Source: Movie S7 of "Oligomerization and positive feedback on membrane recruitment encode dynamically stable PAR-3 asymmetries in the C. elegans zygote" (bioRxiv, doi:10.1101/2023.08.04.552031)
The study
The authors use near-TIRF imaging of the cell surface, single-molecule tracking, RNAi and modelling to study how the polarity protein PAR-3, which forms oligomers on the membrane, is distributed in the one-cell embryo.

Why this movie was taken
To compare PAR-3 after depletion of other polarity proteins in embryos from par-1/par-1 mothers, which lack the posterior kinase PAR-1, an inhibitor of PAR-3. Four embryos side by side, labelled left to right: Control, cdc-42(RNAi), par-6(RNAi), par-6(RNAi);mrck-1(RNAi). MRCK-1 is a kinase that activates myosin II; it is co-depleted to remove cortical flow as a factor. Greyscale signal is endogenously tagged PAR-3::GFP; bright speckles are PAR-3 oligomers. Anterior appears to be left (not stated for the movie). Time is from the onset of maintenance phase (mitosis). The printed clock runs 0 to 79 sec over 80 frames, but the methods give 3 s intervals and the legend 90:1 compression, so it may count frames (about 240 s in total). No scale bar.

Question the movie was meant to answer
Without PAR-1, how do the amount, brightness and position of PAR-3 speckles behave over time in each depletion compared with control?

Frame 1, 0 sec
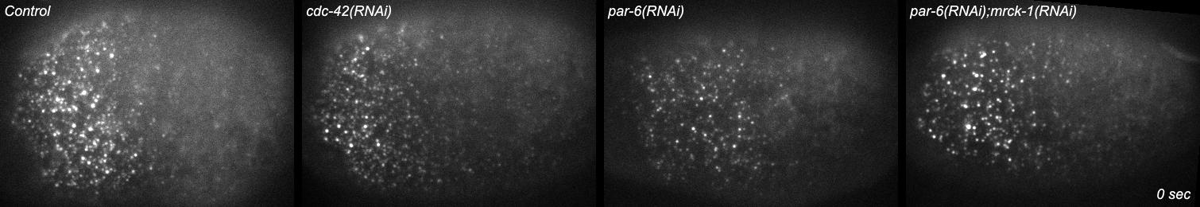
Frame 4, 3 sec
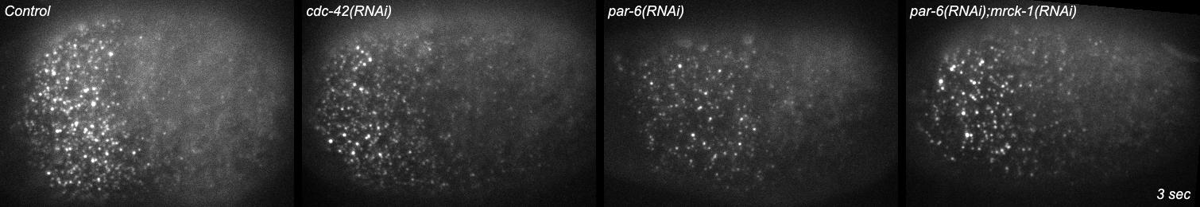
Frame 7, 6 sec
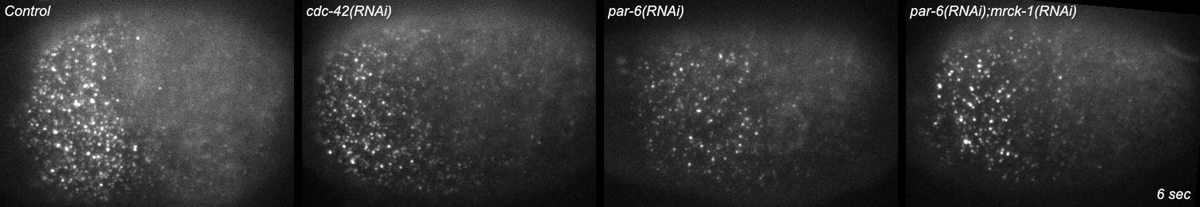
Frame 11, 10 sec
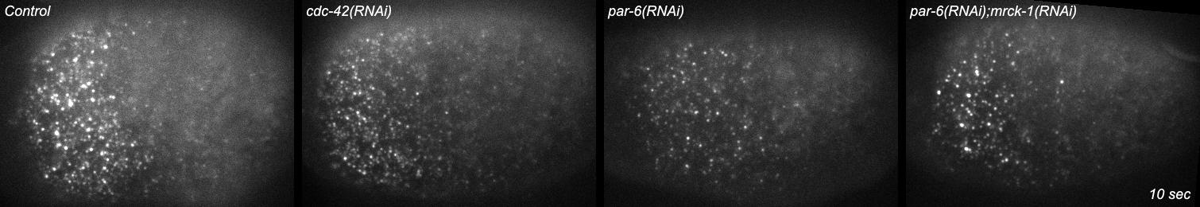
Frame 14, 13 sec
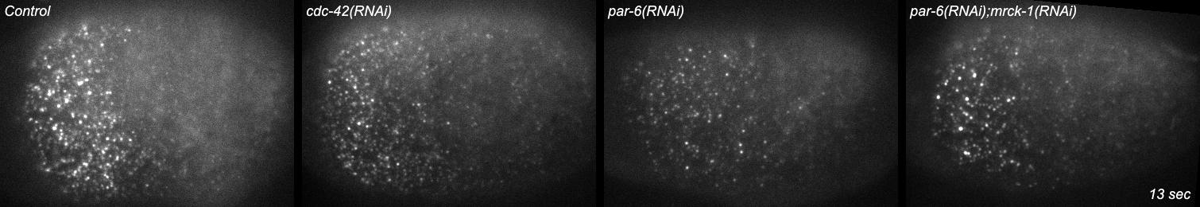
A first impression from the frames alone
Loss of CDC-42 and loss of PAR-6 have opposite effects on the number of PAR-3 clusters. Seen: with PAR-1 absent in both, cdc-42(RNAi) ends with abundant clusters over nearly the whole surface, while par-6(RNAi) ends with sparse, faint, nearly even speckles. Established: CDC-42 and PAR-6 act with PKC-3 in the anterior. Inference: if PAR-6 acted only through CDC-42, the two depletions should look alike. PAR-6, perhaps with PKC-3 held by PAR-3, may stabilize oligomers independently of CDC-42. Depletion strength, embryo timing and display scaling could contribute.

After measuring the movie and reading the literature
Two polarity proteins affect PAR-3 clusters differently
In one worm embryo per condition, all lacking PAR-1, removing CDC-42 let PAR-3 clusters fill the rear half while removing PAR-6 made them fade, a contrast the source paper already plots over 6 and 9 embryos and discusses.

What cannot be tested here comes first: the movie holds one embryo per condition, I found no cdc-42;par-6 double depletion, and imaging of this kind does not reveal mechanism.

PAR-3 forms oligomers marking the front of the worm zygote. CDC-42 and PAR-6 (with PKC-3) act there together, so one might expect their loss to look alike. In Movie S7, without the rear inhibitor PAR-1, it does not.

In the one cdc-42(RNAi) embryo, posterior spots rise from 1.5 to 5.1 per 1000 px while the anterior stays near 9.5. In the one par-6(RNAi) embryo, anterior spots fall from 6.8 to 1.7 and the rear gains none. The direction holds at six thresholds and two gains, and bleaching or focus cannot give it. 'Opposite' is too broad: anterior signal falls in both, by 17% and 87%, and bright anterior spots decline in cdc-42 as well. The control's rear also rises, from 1.4 to 2.9. When the cdc-42 panel is dimmed to a third, its whole-panel count no longer rises, so the firm part is the rear.

Movie S6, with PAR-1 present, does not repeat the opposition. There cdc-42 anterior spots fall from 148 to 70, more than control, and the rear does not fill, though par-6 ends lower at 28. The rear gain thus seems to need absence of PAR-1, from one embryo each and Fig. 7B,D.

The source paper reports the contrast. Figure 7D plots it over 6 cdc-42 and 9 par-6 embryos; the text contrasts the two and concludes that PAR-6/PKC-3 act independently of CDC-42 in recruitment feedback. That supports half of the reader's inference. The other half, that PAR-6 stabilizes oligomers, is not supported: disassembly rates overlap control in both depletions, though only early maintenance was measured. Asymmetric monomer recruitment is lost in par-6;mrck-1 embryos and after PKC-3 inhibition, and is reduced in cdc-42 embryos.

Evidence against a pure recruitment account is in Fig. S6: the combined monomer release ratio drops from about 2.2 to 1.3 after CDC-42 depletion and about 1.9 to 1.3 in par-6;mrck-1. Raised basal recruitment after CDC-42 loss is a model inference, which I put at even odds.

The nearest independent paper I opened, PMC5563072, already separates PAR-3-dependent clusters from a CDC-42-dependent diffuse assembly of aPKC. The observation is real, is a stated result of the source paper, and leaves only the double depletion open.

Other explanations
1. PAR-6/PKC-3 stabilizes oligomers (first reader). For: anterior spot brightness (p90) falls 65 to 23; monomer release ratio also falls (Fig. S6D). Against: disassembly constants overlap control (Fig. 8B; text). A small or late effect is not excluded. About 15%.
2. CDC-42 loss lengthens posterior monomer residence rather than raising recruitment. For: Fig. S6M,N,P. Against: in those embryos recruitment asymmetry also drops (Fig. 8F), and longer residence could follow from more posterior PAR-3. About 30% as main CDC-42 route.
3. Display gain, bleaching, focus. For: par-6 panel is dimmer from frame 1. Against: threshold sweep at two gains, relative threshold, 7% mean loss, stable width. About 2%.
4. Unequal depletion strength. For: RNAi, one embryo each. Against: strong depletion verified by symmetric first and second cleavages (not per movie embryo); a graded loss of one pathway would not give posterior PAR-3 above control. About 4%.
5. Posterior-directed flow in par-6. For: slanted streaks (Fig. 7C). Against: par-6;mrck-1 also fades (anterior sum x0.20), although less than par-6 (x0.13). Contributory; about 5% as main cause.
6. Timing at mitotic exit. For: cdc-42 posterior rise accelerates after about frame 60, and Fig. 2 controls rise after maintenance. Against: Fig. 7D shows a steady rise from -240 s, and par-6 does not rise by 0 s. Contributory.

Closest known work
Nearest: PMC11383301 (opened), the source preprint itself. Same movie, quantification and conclusion that PAR-6/PKC-3 act independently of CDC-42. Differs from the first reader only in mechanism. Nothing in the observation is left as new; only the double-depletion test is open.
PMC5563072 (passages opened), Rodriguez et al. 2017: distinct clustered PAR-3-dependent and diffuse CDC-42-dependent aPKC assemblies; CDC-42 depletion increases PAR-6 clustering, PKC-3 inhibition decreases it. Same idea of divergent roles; differs in measuring PAR-6/PKC-3 in establishment phase, not PAR-3 in par-1 mutants.
PMC3785961 (passages opened), review: CDC-42-dependent PAR-6 puncta lacking PAR-3, and loss of cortical PAR-6 in maintenance if it cannot bind CDC-42. Background only.

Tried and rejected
- Display gain: rejected by sweep of six thresholds at two gains and a background-relative threshold. Caution: at 0.35x gain the whole-panel cdc-42 count no longer rises (56 to 48), so only the posterior rise is claimed as robust.
- Bleaching: rejected, 7% panel loss versus 87% spot-signal loss.
- Focus: unlikely, width stable within 7%.
- Repeated or spliced frames: no sign.
- Flow as sole cause: rejected by par-6;mrck-1.
- Negative-peak noise control: uninformative in dense anterior regions, where gaps between spots count as peaks; in the posterior at most 0.3 per 1000 px against 5.1 cdc-42 spots.
- Recruitment as the only change: not sustained, monomer release also differs (Fig. S6D,P).
- Searches found no paper outside the source reporting this comparison for PAR-3 in par-1 mutants.

